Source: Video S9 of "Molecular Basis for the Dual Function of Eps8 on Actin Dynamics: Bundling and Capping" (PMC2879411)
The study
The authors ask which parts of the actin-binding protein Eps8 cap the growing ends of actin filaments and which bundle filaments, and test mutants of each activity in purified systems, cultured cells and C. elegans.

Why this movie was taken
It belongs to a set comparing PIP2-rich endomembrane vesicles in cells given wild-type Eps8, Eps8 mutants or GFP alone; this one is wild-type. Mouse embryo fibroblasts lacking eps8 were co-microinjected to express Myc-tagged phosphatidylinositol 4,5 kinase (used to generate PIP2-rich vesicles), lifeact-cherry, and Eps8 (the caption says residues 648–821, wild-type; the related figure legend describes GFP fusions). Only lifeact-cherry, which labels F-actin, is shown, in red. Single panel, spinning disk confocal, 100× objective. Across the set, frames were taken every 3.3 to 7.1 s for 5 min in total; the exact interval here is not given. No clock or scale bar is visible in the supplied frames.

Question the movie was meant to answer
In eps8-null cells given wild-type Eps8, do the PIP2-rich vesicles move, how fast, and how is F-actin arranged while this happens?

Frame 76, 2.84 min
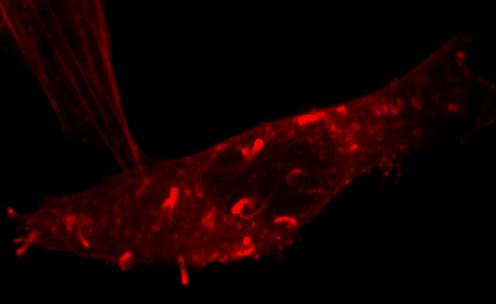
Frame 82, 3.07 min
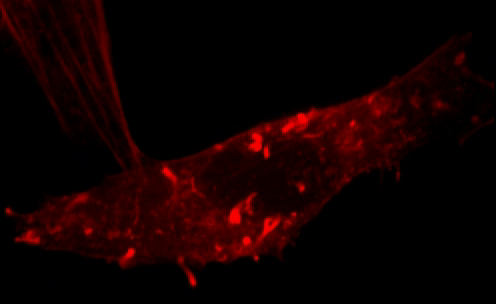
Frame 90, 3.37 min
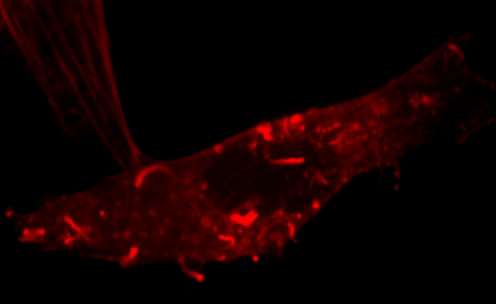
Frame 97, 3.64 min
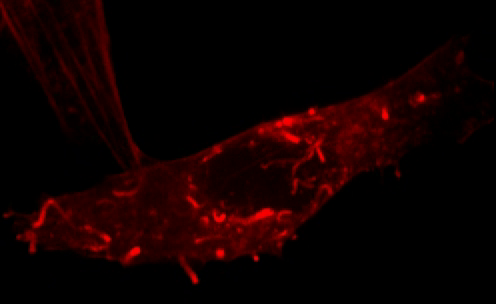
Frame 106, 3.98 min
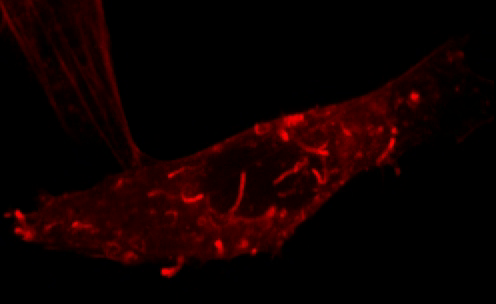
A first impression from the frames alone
A vesicle-like, dense-tipped protrusion sweeps back and forth about a fixed base. Seen: the rod's base hardly moves. Its tip points outward at 2.84 min, leans away from the left cell tip at about 3.07-3.64, swings through straight to lie bent toward the left tip at about 3.98-4.39, then returns through outward (4.55) to lean away again (4.70-4.85). The rod looks shortest when strongly bent. The notes read each position as separate flexing or pivoting, but in order they look like one full sweep lasting roughly 1.5 min. Known: filopodia in other cells can rotate and buckle when their actin shaft is twisted or pulled by motors. Inference: the tip may precess around a cone, driven by an off-centre push from a tip vesicle or by torsion of the shaft, and the focal plane shows only its projection. One cycle cannot prove periodicity.

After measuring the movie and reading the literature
Actin rod at cell edge swings, hinged below
One dense-tipped actin rod pushing out of a cell edge swung from side to side about a nearly fixed base, its outer half turning a few seconds before its inner half in two of three measured stretches; by eye, two rods in a second cell swung similarly, but what drives the motion was not tested.

What could not be tested comes first: vesicle and membrane are unlabelled, there is one focal plane, and no inhibitor was used, so the cause of the motion is open. The head-before-base order was measured in one rod only; the single attempt to repeat it (S13) gave no lag and was technically unsound.

What is seen: the rod below the nucleus is real and continuous. It appears at the margin at frame 72, grows outward in about 14 s, then stays attached to the end. It has a wide bright head and thin tail like the rockets inside the cell and in Fig. S7, so I read it as a comet that has pushed out a membrane finger. That is inference.

In the distinct images the tip goes from straight out to +47 degrees, across to -80, back to only +13, then leftward again. The first reader's order is right in outline. But the last rightward lean is mostly a kink of the outer half, the base drifts by about a quarter of rod length, and the rod is not shortest when most bent. Right extremes are about 1.4 min apart once; half-cycles of 46 and 24 s do not support a steady rhythm.

Order along the rod: the outer half turned about 4.5 s before the inner half in two of three overlapping segments, and did not around the first right extreme (-1 s). The overall 3-6 s lag held for nine settings. This favours drive near the tip over passive swinging from the root, without proving it.

A cone-like motion is undecided. Shorter rods have larger heads (p about 0.03, best of six uncorrected tests), as foreshortening would give. But the head does not dim, and the cruder statistics in a check do not agree. Tail compaction remains possible.

Repeats: by eye, two rods in the capping-and-bundling mutant swing, hook and return; S10-S12 show bent or whipping margin rods without a clear cycle. With one cell per condition, I say only that in that mutant cell the motion occurred without those Eps8 activities.

The paper reports rocketing speed and tail localisation, not this. The nearest paper opened, PMC8960877, already shows filopodia sweeping and buckling about a fixed base; protrusions by actin-propelled bacteria and oscillation under a tip force are also known. What remains is a probable comet doing it, with a distal lead in one rod. Fast z-stacks with labelled vesicle and membrane would decide.

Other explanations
1. Precession or out-of-plane sweeping (about 20%). For: short near crossings and long at extremes, short rods with larger heads (uncorrected p about 0.03); an S13 rod becomes a round bright spot and lengthens again. Against: the head does not dim when it should leave focus; total intensity rises with rod length in three measured sets (rho 0.51-0.68) where pure foreshortening in a thick section predicts no change; length against peak not significant in S9 (0.19, p 0.41) or the right S13 rod (-0.27, p 0.12), and positive in the left one (0.32, p 0.04). A check is contaminated, so weak both ways. Tail compaction also fits.
2. Filopodial torsion (about 15%). For: PMC8960877 reports sweeping, buckling filopodia at 0.004-0.008 Hz; ours is about 0.012 Hz from one cycle. Against: comet form, rapid emergence, mean speed about 3 deg/s against 0.1-0.5 there. Handedness not measurable.
3. Base or margin motion swings the rod (about 10%). For: 5-6 px base drift. Against: distal lead in both later swings; its main step comes after the left swing starts. The first rightward lean, with no lead, is not excluded.
4. Different protrusions in turn (<3%): continuous in every distinct image. Earlier rods at this site (frames 1-18, 51-60) may be the same or other comets.
5. Stage drift or repeated frames (<2%): up to 3.6 px, too small for the swing.

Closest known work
NEAREST: PMC8960877 (opened, passages). Same: Lifeact-labelled protrusions sweep about an anchored base, rotate and buckle over minutes. Left as new: the protrusion looks like a comet, and its outer half led in 2 of 3 segments of one rod.
PMC3728924 (opened, passages): actin-propelled bacteria push out membrane protrusions; same geometry, no swinging in the passages read.
PMC12421892 (opened, passages): time course of such protrusions; no bending or swinging in the passages read.
PMC11285820 (opened, passages): theory that a follower force at the tip makes a base-pinned elastic filament oscillate; same proposed mechanics, theory only. I did not establish that it predicts a distal lead.
PMC12056559 (abstract only): rotation-to-beating of pinned motor-driven filaments.
Searches in checks gave no match; older PIP5-kinase comet papers were not among the hits, so absence from print is not shown.

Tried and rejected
First centreline run: base jumped along the margin in the left swing; a check clipped the head at y = 267. Both replaced. A check's null angle-length correlations are therefore not used.
Whole-movie shape statistics and reversal counts: contaminated by a bright neighbouring ball, margin clipping and path loss, and cut short for S11; they did not support foreshortening and are reported under rival 1.
S13 head/tail lag: best at zero lag (r 0.85), which counts against a repeat of the lead, but the path often left the rod and images are about 6.5 s apart; not a valid test.
Total brightness in the left swing falls because the rod leaves the box. Angle against chord (|angle-20|, rho 0.49) used a chosen offset and no autocorrelation control; not relied on.
Handedness and depth cannot be read in one plane; no pixel size is given for the movie.

